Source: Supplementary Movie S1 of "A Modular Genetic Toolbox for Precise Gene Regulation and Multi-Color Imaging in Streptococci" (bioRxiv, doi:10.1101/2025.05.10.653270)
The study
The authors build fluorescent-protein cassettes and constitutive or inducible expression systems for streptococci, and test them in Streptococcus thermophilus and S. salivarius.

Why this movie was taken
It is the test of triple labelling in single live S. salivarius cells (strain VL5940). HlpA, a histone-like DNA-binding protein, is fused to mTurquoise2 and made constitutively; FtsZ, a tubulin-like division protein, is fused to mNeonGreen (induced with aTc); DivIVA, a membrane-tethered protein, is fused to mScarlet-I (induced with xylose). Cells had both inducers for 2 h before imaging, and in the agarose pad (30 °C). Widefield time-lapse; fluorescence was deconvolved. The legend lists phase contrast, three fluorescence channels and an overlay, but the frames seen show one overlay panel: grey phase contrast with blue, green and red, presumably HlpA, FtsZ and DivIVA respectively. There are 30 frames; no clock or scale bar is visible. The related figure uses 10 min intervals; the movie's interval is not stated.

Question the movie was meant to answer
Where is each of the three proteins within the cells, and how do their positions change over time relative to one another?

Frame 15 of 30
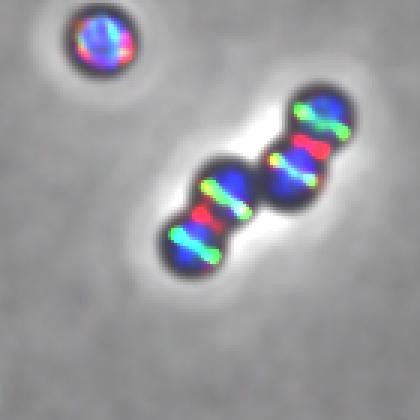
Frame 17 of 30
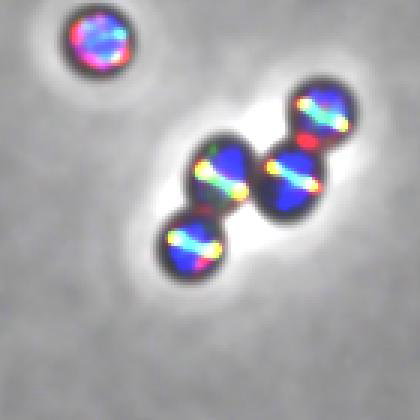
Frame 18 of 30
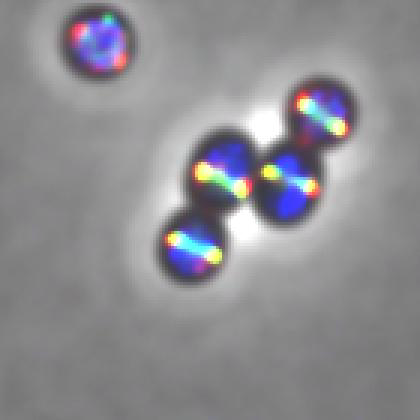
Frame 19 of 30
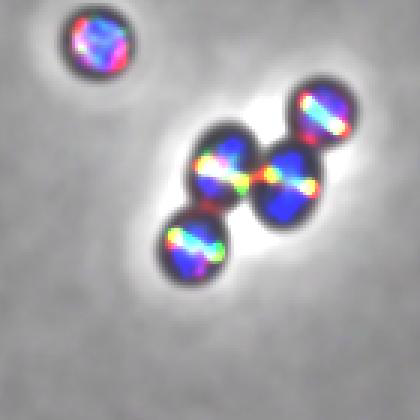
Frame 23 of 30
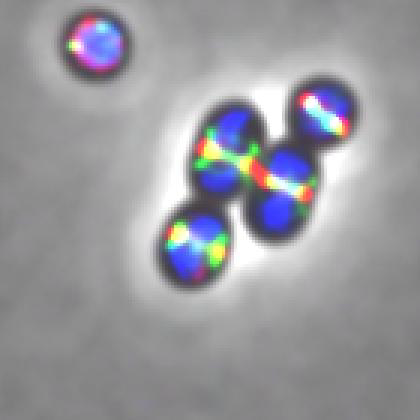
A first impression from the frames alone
FtsZ rings narrow in cells that neither elongate nor branch FtsZ outward. Seen: this outer cell keeps its size while its FtsZ shortens to a little over half the span between strengthening DivIVA edges. It forms no lasting flanking FtsZ, and HlpA still overlaps the ring. The starting round cell earlier narrowed its FtsZ to a central spot without growing. Growing cells instead lengthen and branch FtsZ outward while their central FtsZ is still wide. Inference: ring closure may proceed without peripheral wall growth, whereas outward handover of FtsZ may need it, because MapZ-like guides are thought to be carried by new wall. If so, growth arrest would uncouple two steps that normally overlap, and septa could close over unsegregated DNA. Two cells behave alike, but only one lineage is present.

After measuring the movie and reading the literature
Division rings narrow in two non-growing streptococcal cells
In 2 of 2 streptococcal cells that did not visibly lengthen, the FtsZ division ring still shrank, part-way and then stalling in one, and down to a spot in the other, where FtsZ then scattered away from the centre without visible growth.

What cannot be tested comes first: this movie has no wall label, MapZ marker, 3D stack or growth block, so septum closure, the cause of arrest and any need for growth in FtsZ handover are open. One of the two cells also goes against the handover claim.

The claim has two halves. FtsZ narrowing without lengthening is seen in 2 of 2 non-lengthening cells. Lack of outward FtsZ is seen in 1 of 2.

The outer cell keeps a constant outline over frames 19-28 (3652 ± 39 px), while the same method finds neighbours growing from about 5400 to 5850 px in two frames. Its FtsZ band shortens from 59.5 to 40 px, or 57.5 to 36 px at a stricter threshold. The DivIVA span does not shrink, so the FtsZ/DivIVA ratio falls from 0.84 to 0.57. The course is not smooth: the ratio rebounds to about 0.75 at frames 27 and 29, and there is no trend after frame 24. The ring narrows by about a third, then stalls. Sibling B1 instead goes from 42 to 11 px between frames 22 and 26, with flanking FtsZ present. Matching Figure 7c puts the movie near 5 min per frame.

The round cell narrows further, from 40 to 23 px over frames 1-10, at aspect ratio near 1. It does not then keep FtsZ at the centre. At frames 10-11 the spot dissolves into a halo and foci, and at frame 12 a DivIVA bar crosses the cell with FtsZ foci beside it, with no visible growth. Orderly side rings cannot be judged once the cell turns end-on.

Tilt is a poor explanation, since a tilted circle keeps its long projected axis. Hidden elongation is unlikely while the band is side-on. Clipping is a limit, but brightening would widen the band. DNA overlap cannot be tested in the saturated blue overlay; Figure 7c shows one unsplit HlpA mass in the outer cell.

Why these cells stop is unknown; light or induced extra gene copies are possible (inference).

The paper displays both cells in Figure 7c; the passages read neither measure nor discuss them, and its blots do not bear on them. The nearest known work is in L. lactis, where amoxicillin-rounded cells septate normally. The published pneumococcal model links early FtsZ handover to MapZ and peripheral synthesis, with streaming as an alternative. What is left is a small, spontaneous example in two cells; the causal half is unsupported.

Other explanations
1. Sick or photodamaged cells, or cells burdened by fusion expression, stalling mid-division. About 45%; compatible with the best explanation as the reason for arrest. For: ectopic second copies of ftsZ and divIVA are induced and three channels are exposed repeatedly; the outer ring stalls; the round cell shows no clear new ring pair after f13. Against: siblings divide under the same light; the authors saw no morphological defect with the xylose-induced DivIVA fusions.
2. Narrowing by fading, threshold or clipping. About 15%. For: deconvolved, saturated overlay. Against: same trend at two thresholds; the band stays bright to its ends; brightening would lengthen it; the Fig. 7c FtsZ panel also looks shorter at 140 than at 70 min (by eye).
3. Ring tilt. About 10%. Against: tilt conserves the long axis. Patchy or partial rings could still mislead; the rebounds show such variability.
4. Elongation hidden along the optical axis. Under 10% while the band is side-on (outer f15-30, round f1-10); quite possible for the round cell after f13, when DivIVA forms a face-on ring.
5. The round cell was in late normal septation, its elongation complete before frame 1. About 25%. Against: aspect ratio near 1, unlike dividing neighbours at 1.5-1.8.

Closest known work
NEAREST: PMC5965867 (opened, passages). Lactococcus lactis: amoxicillin selectively blocks elongation, giving round cells whose septation is not altered; it also states that PBP2b depletion gives chains of lentil-shaped pneumococci and that PBP2b loss gives rounded L. lactis and S. thermophilus. Same: septation without normal elongation in ovococci. Differs: drug or mutant; no FtsZ-width course in spontaneously arrested cells in the passages read. Left as new: only that such a course is visible in two untreated S. salivarius cells.
PMC6386697 (opened, passages). Pneumococcus: nascent FtsZ rings leave early septa with MapZ, presumably driven by peripheral synthesis; streaming without MapZ as a failsafe, and en masse FtsZ streaming in about 7% of dividing S. mutans. Same: outward handover and a growth-linked model. Differs: no growth-arrested cells in the passages read. Streaming could explain the round cell.
PMC11481917 (opened, passages). Pneumococcal divIVA mutants: impaired septum splitting and peripheral synthesis, longer late-division stage. Same: closure can run ahead of splitting. Differs: mutant, labelled wall.
PMC3983041 (opened, passages): divIVA loss hinders elongation and rounds cells.
PMC10653890 (opened, passages): PBP2b depletion gives lentil-like cells.

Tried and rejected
A free search for the brightest band caught the halo and returned about 57-64 px at every outer-cell frame, i.e. no narrowing; the drawn lines ran off the band, so it was replaced by a measure centred on the fitted outline. Outline length along the division axis was limited by the touching neighbour; whole-cell area and axes were used. The first component measure cut the ring at f29 (40.5 px); the corrected value is 50.5, which counts against smooth narrowing. The red span of a check was clipped at 62 px and was remeasured without that limit. DNA overlap from the blue overlay was abandoned because blue is saturated.

